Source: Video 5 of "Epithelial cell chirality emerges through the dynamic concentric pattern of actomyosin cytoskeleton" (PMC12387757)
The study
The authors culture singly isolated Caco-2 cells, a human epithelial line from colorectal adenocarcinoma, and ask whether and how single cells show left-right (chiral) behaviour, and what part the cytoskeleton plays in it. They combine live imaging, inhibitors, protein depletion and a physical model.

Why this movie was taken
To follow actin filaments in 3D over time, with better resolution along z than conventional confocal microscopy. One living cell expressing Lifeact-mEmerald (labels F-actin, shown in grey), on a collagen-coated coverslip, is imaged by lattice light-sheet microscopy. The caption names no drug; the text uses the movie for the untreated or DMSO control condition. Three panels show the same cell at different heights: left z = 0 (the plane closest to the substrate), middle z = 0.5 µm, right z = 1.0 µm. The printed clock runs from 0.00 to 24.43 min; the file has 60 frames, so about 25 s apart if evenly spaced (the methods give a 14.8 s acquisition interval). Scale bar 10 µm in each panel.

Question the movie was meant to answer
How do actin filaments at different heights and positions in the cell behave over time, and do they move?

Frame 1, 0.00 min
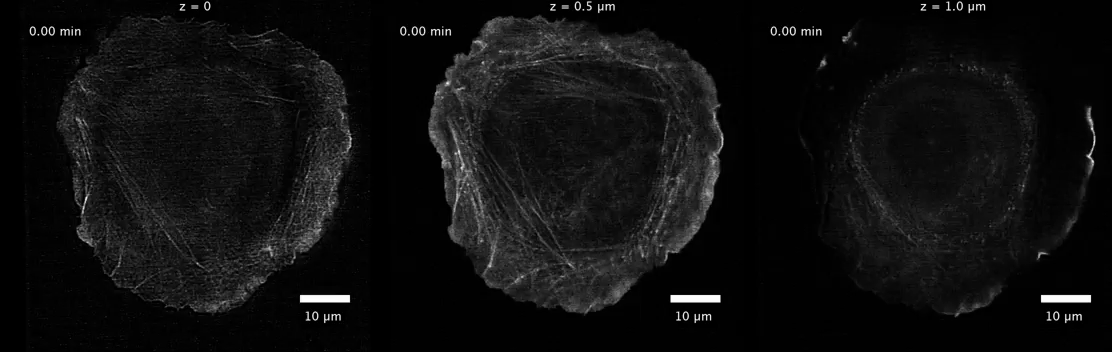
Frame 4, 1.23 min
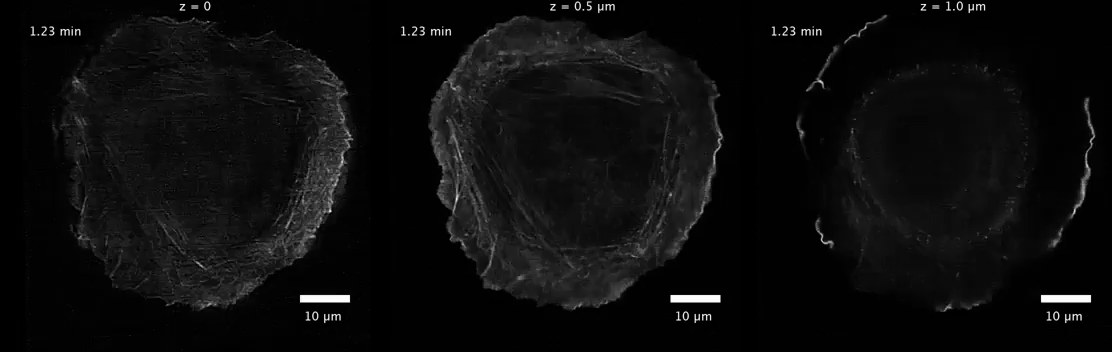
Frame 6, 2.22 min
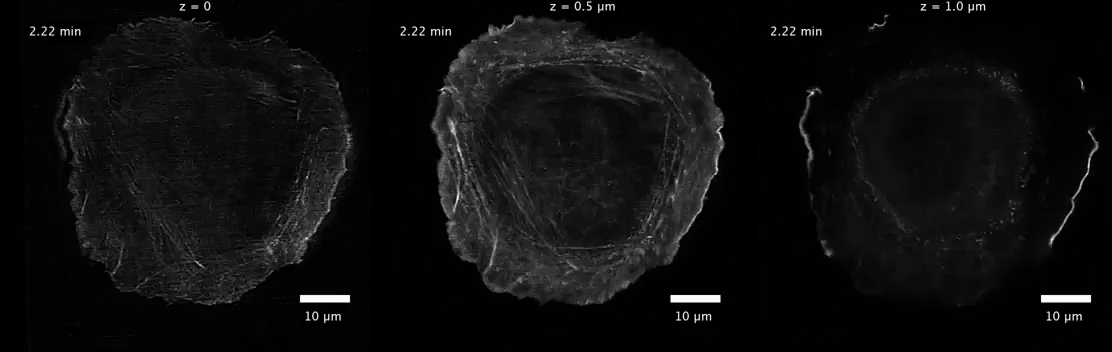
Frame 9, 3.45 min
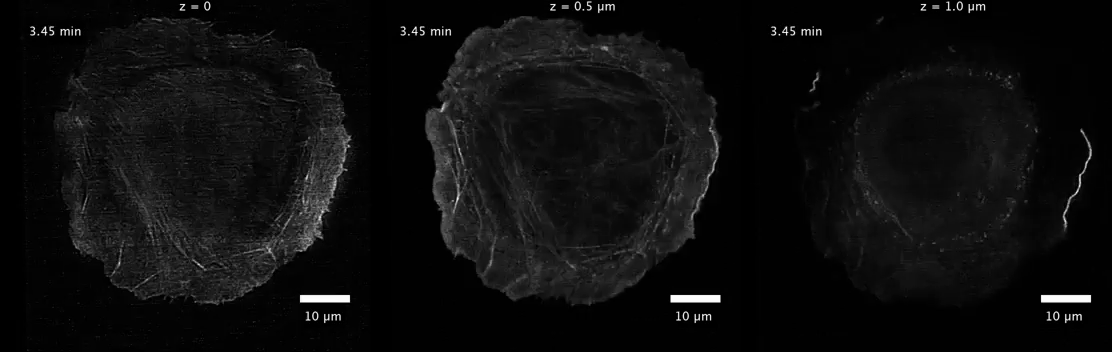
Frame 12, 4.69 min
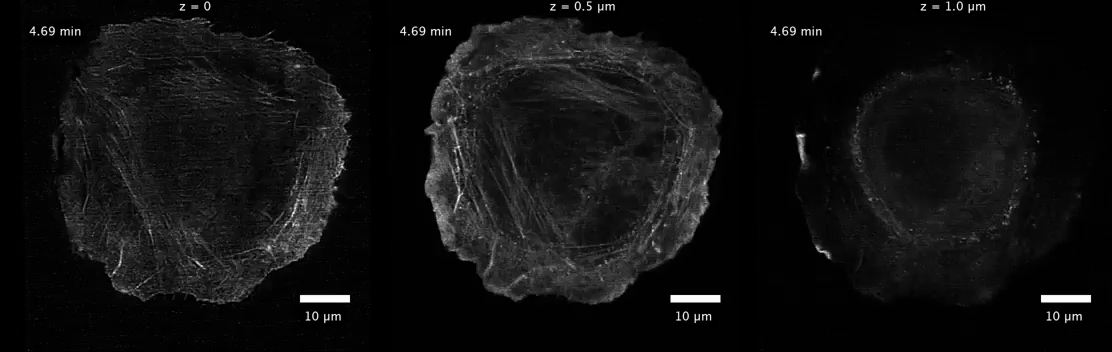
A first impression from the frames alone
Actin puncta circle clockwise above a basal network that hardly turns. Seen and measured in the notes: ring puncta drift clockwise at about 0.15 µm/min, spots at 0.5 µm move mainly inward, and spots at z = 0 show almost no sideways drift. A steep change in flow direction across 1 µm of height, in a cell without neighbours, is the most direct sign of chirality here. It suggests that the torque acts on dorsal or perinuclear actin and that adhesions resist it below (inference). Two alternatives remain. A nucleus or cell body turning from above could carry the puncta. Inward-flowing, tilted structures cut by a fixed optical plane could also look like sideways drift; this deserves attention because the drift is strongest on the left and upper left.

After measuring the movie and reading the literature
Upper actin turns clockwise above still basal fibres
In the one lone gut epithelial cell filmed at separate heights, small actin dots near the upper surface drift clockwise around the cell body while fibres one micrometre below barely move, which the source paper already describes as the top of the cell twisting over a still base.

What cannot be tested comes first. The movie has one cell, three fixed planes and no nuclear or adhesion label, so it cannot show what drives the turning or what holds the base still. The contrast between heights is seen in one of one cell.

That contrast is real. Along the ring of spots, kymographs at 1.0 µm show many tracks sloping clockwise, while at the substrate the lines are vertical. Tracked spots drift clockwise at 0.02, 0.08 and 0.15 µm/min at 0, 0.5 and 1.0 µm, and shuffling the frames abolishes this. Cross-correlation, which avoids linking spots, gives 0.03 (-0.01 to 0.07), 0.07 (0.02 to 0.12) and 0.25 (0.18 to 0.34). An artificial turn of 48 degrees per hour added to the basal plane was read back as 53, or -45 when reversed, so the method would have seen basal turning.

Slanted structures flowing inward through a fixed plane could imitate turning. At 1.0 µm, 0.18 µm/min (0.13 to 0.30) remains at zero inflow, and all 18 overlapping windows with little radial motion go clockwise. At 0.5 µm the remainder is 0.02 and not distinguishable from zero, so true turning there is not shown.

Some measurements go against a tidy picture. Short basal tracks have a slight clockwise mean, and 30% of tracks at 1.0 µm run the other way. Drift is weaker on the right. The interior is still or slightly counter-clockwise, with poor texture, and in one SMIFH2 cell the centre turns too. The nucleus is therefore not excluded as the driver.

Clockwise ring flow repeats in two of two measurable SMIFH2-treated cells, and beads on another cell's dorsal surface circle clockwise by the authors' tracks. None of these tests height.

The paper already reports the finding. It describes immobile ventral fibres and clockwise, centripetal dorsal filaments, shows kymographs from apparently this cell, and plots clockwise velocities at the ring in four of four control cells. It cites this movie's left panel when stating that the dorsal region twists relative to the ventral region, and its model predicts dorsally concentrated flow. Rho activator, which lowers dorsal relative to ventral actomyosin, stops nuclear rotation, but it also thickens ventral bundles.

What is left is a number for the 1.0 µm spots, perhaps cleaner evidence of true turning than the published 0.5 µm kymograph. The finding is correct but is the paper's own, so interest as a discovery is low.

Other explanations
1. Tilted structures flowing inward through a fixed plane. If this made the whole drift, it should vanish without inflow. At z=1.0 it does not: intercept +0.18 µm/min (95% 0.13 to 0.30); 18 of 18 windows with radial speed below 0.05 go clockwise (mean 0.19), and where movement is outward it is still +0.12 (88% of 26). Windows overlap and are not independent. Against my reading: tangential and inward speed are correlated (slope about -0.5), so part of the signal may be geometric; the same slope appears in the z=0 plane, so it may also come from measurement. At z=0.5 the intercept is 0.02 (-0.02 to 0.06), so the weak turn there is not shown to be true rotation. As the whole explanation at 1.0 µm: about 7%.
2. Nucleus or cell body carrying the puncta. Tangential speed falls from 0.24 at r 16-24 µm to about 0.1 or less inside, but interior texture is poor and the nucleus unlabelled; not excluded. About 10-15% as the driver.
3. Stage drift or whole-cell rotation. Excluded by the still z=0 plane of the same cell. Below 1%.
4. Tracking or display artefact. Shuffle gives zero, injected turn recovered with the right sign. Below 2%.

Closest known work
Nearest: PMC12387757 (source, opened): same movie, same conclusion. Left over: a number for the z=1.0 puncta, which the figures opened do not plot separately.
PMC6432717 (opened in passages): chiral swirling of actin in fibroblasts (counter-clockwise) and in 12 of 40 latrunculin-treated keratinocytes (clockwise); tilting radial bundles convert inward flow into swirl. Untreated epithelial cells did not swirl, and the passages read do not compare heights.
PMC6237597 (abstract opening only): nuclear rotation in Caco-2 monolayers.
Zebrafish melanophores: nuclear rotation in the same sense and similar twisting, according to the source's Discussion; primary paper not found.

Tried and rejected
Spot tracking as the main speed measure: crowded spots mislink, so it reads lower than correlation. Interior texture (r<12 µm) as a readout of cell-body rotation: weak and inconsistent. Remeasuring Fig 6-video 1: colour maps only. Author response video 1: long DIC and actin recording without height planes, only viewed. The Rho-activator movie was not opened (limit of five), so that result is taken from the paper.

